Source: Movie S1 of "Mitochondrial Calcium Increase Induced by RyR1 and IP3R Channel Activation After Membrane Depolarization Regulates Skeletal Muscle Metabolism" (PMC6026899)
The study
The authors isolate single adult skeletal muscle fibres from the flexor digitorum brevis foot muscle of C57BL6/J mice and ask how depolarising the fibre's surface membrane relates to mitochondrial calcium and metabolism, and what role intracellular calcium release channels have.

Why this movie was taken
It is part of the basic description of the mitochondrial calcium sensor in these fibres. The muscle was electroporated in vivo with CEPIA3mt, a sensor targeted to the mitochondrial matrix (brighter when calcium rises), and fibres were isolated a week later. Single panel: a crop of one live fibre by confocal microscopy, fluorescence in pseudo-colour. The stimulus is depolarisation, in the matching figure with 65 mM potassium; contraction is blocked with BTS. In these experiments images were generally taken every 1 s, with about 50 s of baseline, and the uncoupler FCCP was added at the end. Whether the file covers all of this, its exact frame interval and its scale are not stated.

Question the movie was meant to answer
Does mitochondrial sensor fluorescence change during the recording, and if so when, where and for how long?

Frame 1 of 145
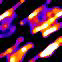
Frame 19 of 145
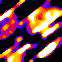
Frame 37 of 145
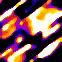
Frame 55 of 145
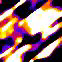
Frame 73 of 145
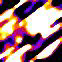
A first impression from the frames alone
Two touching parts of one cluster start at similar signal but end far apart, with the rod holding its gain long after the fall begins. At frame 1 the rod and the block beside it sit at similar mid-to-high display levels, with only small near-ceiling spots. Both rise. After frame 98 the block falls back, is clearly below its start by about frame 131, and is almost gone by frame 140. Much of the rod is still at or near the ceiling at frames 112-128, so it appears to stay at or above its starting level for about 30 frames after neighbouring mitochondria have lost their gain. The notes explain late unclipping by starting brightness, but that does not fully apply here because much of the rod was unclipped at the start. Uniform bleaching or one fibre-wide acidification would not separate neighbours this way. Inference: the rod may have accumulated more matrix calcium, may buffer or extrude it more slowly, or may have kept some membrane potential for longer. A change of focal plane that favours the rod over the block is the main alternative.

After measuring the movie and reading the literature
Rod outlasting its neighbour: extremes come from clipping
In one muscle-fibre movie a single bright mitochondrial rod (1 of 8 bright structures checked) seems to keep its calcium signal after the uncoupler while the patch beside it goes dark; the extreme contrast comes from a colour scale cut at both ends, and whether the smaller difference that is left is biology or imaging cannot be told from this file.

What could not be tested comes first: there are no raw counts, no z-stack and no calcium-insensitive marker, so the cause of any real rod-block difference is untested.

The movie shows mitochondrial calcium rising with potassium and then falling. Fig 2B of the paper is the same crop and marks FCCP near 97 s, so the fall from frame 98 is the uncoupler phase.

The reader saw a bright rod keep its signal as its neighbour faded. On the display this is there: the tracked rod stays at or above baseline to frame 128, its flank only to 98, and their difference grows from 68-100 to 200. But it is one pair. Of 8 bright ridges followed with their flanks, 1 of 8 outlasts its flank by 10 or more frames, and 4 of 8 fall first. The two parts did not start alike (196-211 vs 112-122), and the lag ranges from about 10 to 30 frames with the method.

The extreme contrast is mainly a display effect. The rod is cut at the ceiling in 47-93% of its samples over frames 60-128, and black hides an offset of roughly 86-236 units (inferred by matching Fig 2B). With an offset of 150, neighbour pairs where one keeps its level and the other loses half go from 10.9% to 0.0%.

A milder difference survives: at offset 150, 11.2% of pairs still have one at rest and the other at 0.78 or lower, versus none in the movie's own pre-stimulus frames. I first blamed movement. The measurements only partly allow that. Rod and flank are about 0.35 um apart, near the stated resolution, and the fibre drifts and the lens moves. Yet the cluster's shift is along the rod (2.82 px) and hardly across it (-0.27 px), and drift had reached 0.8 px before FCCP. A depth change remains possible but is not shown.

Movie S7, with the same sensor and FCCP and no drift in that channel, has at most 0.23% extreme pairs. Its scale is unknown, and blurring Movie S1 cuts its figure to 1.0-3.4%, so S7 is supportive, not decisive.

The paper says FCCP acted similarly in two regions. Its ROI2 is this cluster minus the rod core, and my SD map shows the same hole where pixels sit at the ceiling. Fig 3 shows pooled falls only. The rod was not plotted.

Verdict: observation partly confirmed for one pair; extreme contrast a clipping artefact (about 85%); the remaining difference undecided, with a real local calcium difference at about 13% for the strong form.

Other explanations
1. Real local difference in calcium load, buffering or efflux. For: growing rod-flank difference; moderate pairs survive the offset (11.2%); Fig 2B ROIs differ after FCCP (ROI4 about -12% while ROI3 is near 0). Against: 1 of 8 ridges; 4 of 8 go the other way; rod gain unmeasurable at ceiling; baseline unstable; not found in S7. Mechanism untested.

2. Residual membrane potential in the rod, about 5%. For: in S7/S8, TMRE retained before FCCP correlates weakly with CEPIA retained after it (Spearman 0.29) and the last TMRE lies on bright structures. Against: TMRE index falls to 1-2 within 10 frames of FCCP; display floor favours bright structures; no TMRE in this fibre.

3. Clipping alone with one common time course. Against: difference grows and moderate divergence survives the offset. Rejected as the whole answer.

4. Sideways slip of the ROI. Against: shift runs along the rod. Rejected as the whole answer.

5. Uniform bleaching or acidification: cannot separate neighbours alone; may set the low end level (inference).

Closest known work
Nearest: PMC6026899 (source, opened): same movie; cluster pooled as ROI2, rod core excluded, similar FCCP fall reported; heterogeneity reported for the rise in surface vs inner mitochondria. Left as new: only a possible rod-versus-flank difference in the fall, one pair.

PMC7029041 (opened, passages): R-CEPIA3mt in HeLa; subcellular heterogeneity of rises, but FCCP rapidly lowered fluorescence in all mitochondrial domains. Differs in cell and sensor.

PMC4178183 (opened, passages): mouse FDB, local FCCP; only mitochondria under the flow depolarise. Differs: TMRE, tens of um, local delivery.

PMC8554132 (opened, passages): review of muscle mitochondrial heterogeneity; nothing on neighbours after an uncoupler in the passages read.

PMC7349584: single-mitochondrion MCU work, abstract opening only, not opened.

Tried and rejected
- One decay plus gain/offset as full answer: rejected (moderate pairs survive offset).
- Sideways movement of 0.18 um, my own first idea: rejected, the shift is along the rod.
- 'Movement began with FCCP', also mine: rejected, -0.8 px by frame 97.
- A general rule that bright rods outlast flanks: rejected, 3 of 8 by 5+ frames, 4 of 8 reversed.
- Splices or repeats: none seen; frame differences have no zero and no jump.
- S7 as decisive control: weakened, since blur lowers the S1 signal too.
- TMRE link: weak and in another fibre.
- Fixed lens ROI: discarded, lens leaves it.
- Literature searches: no report found of touching muscle mitochondria separating after FCCP; titles and abstracts only.

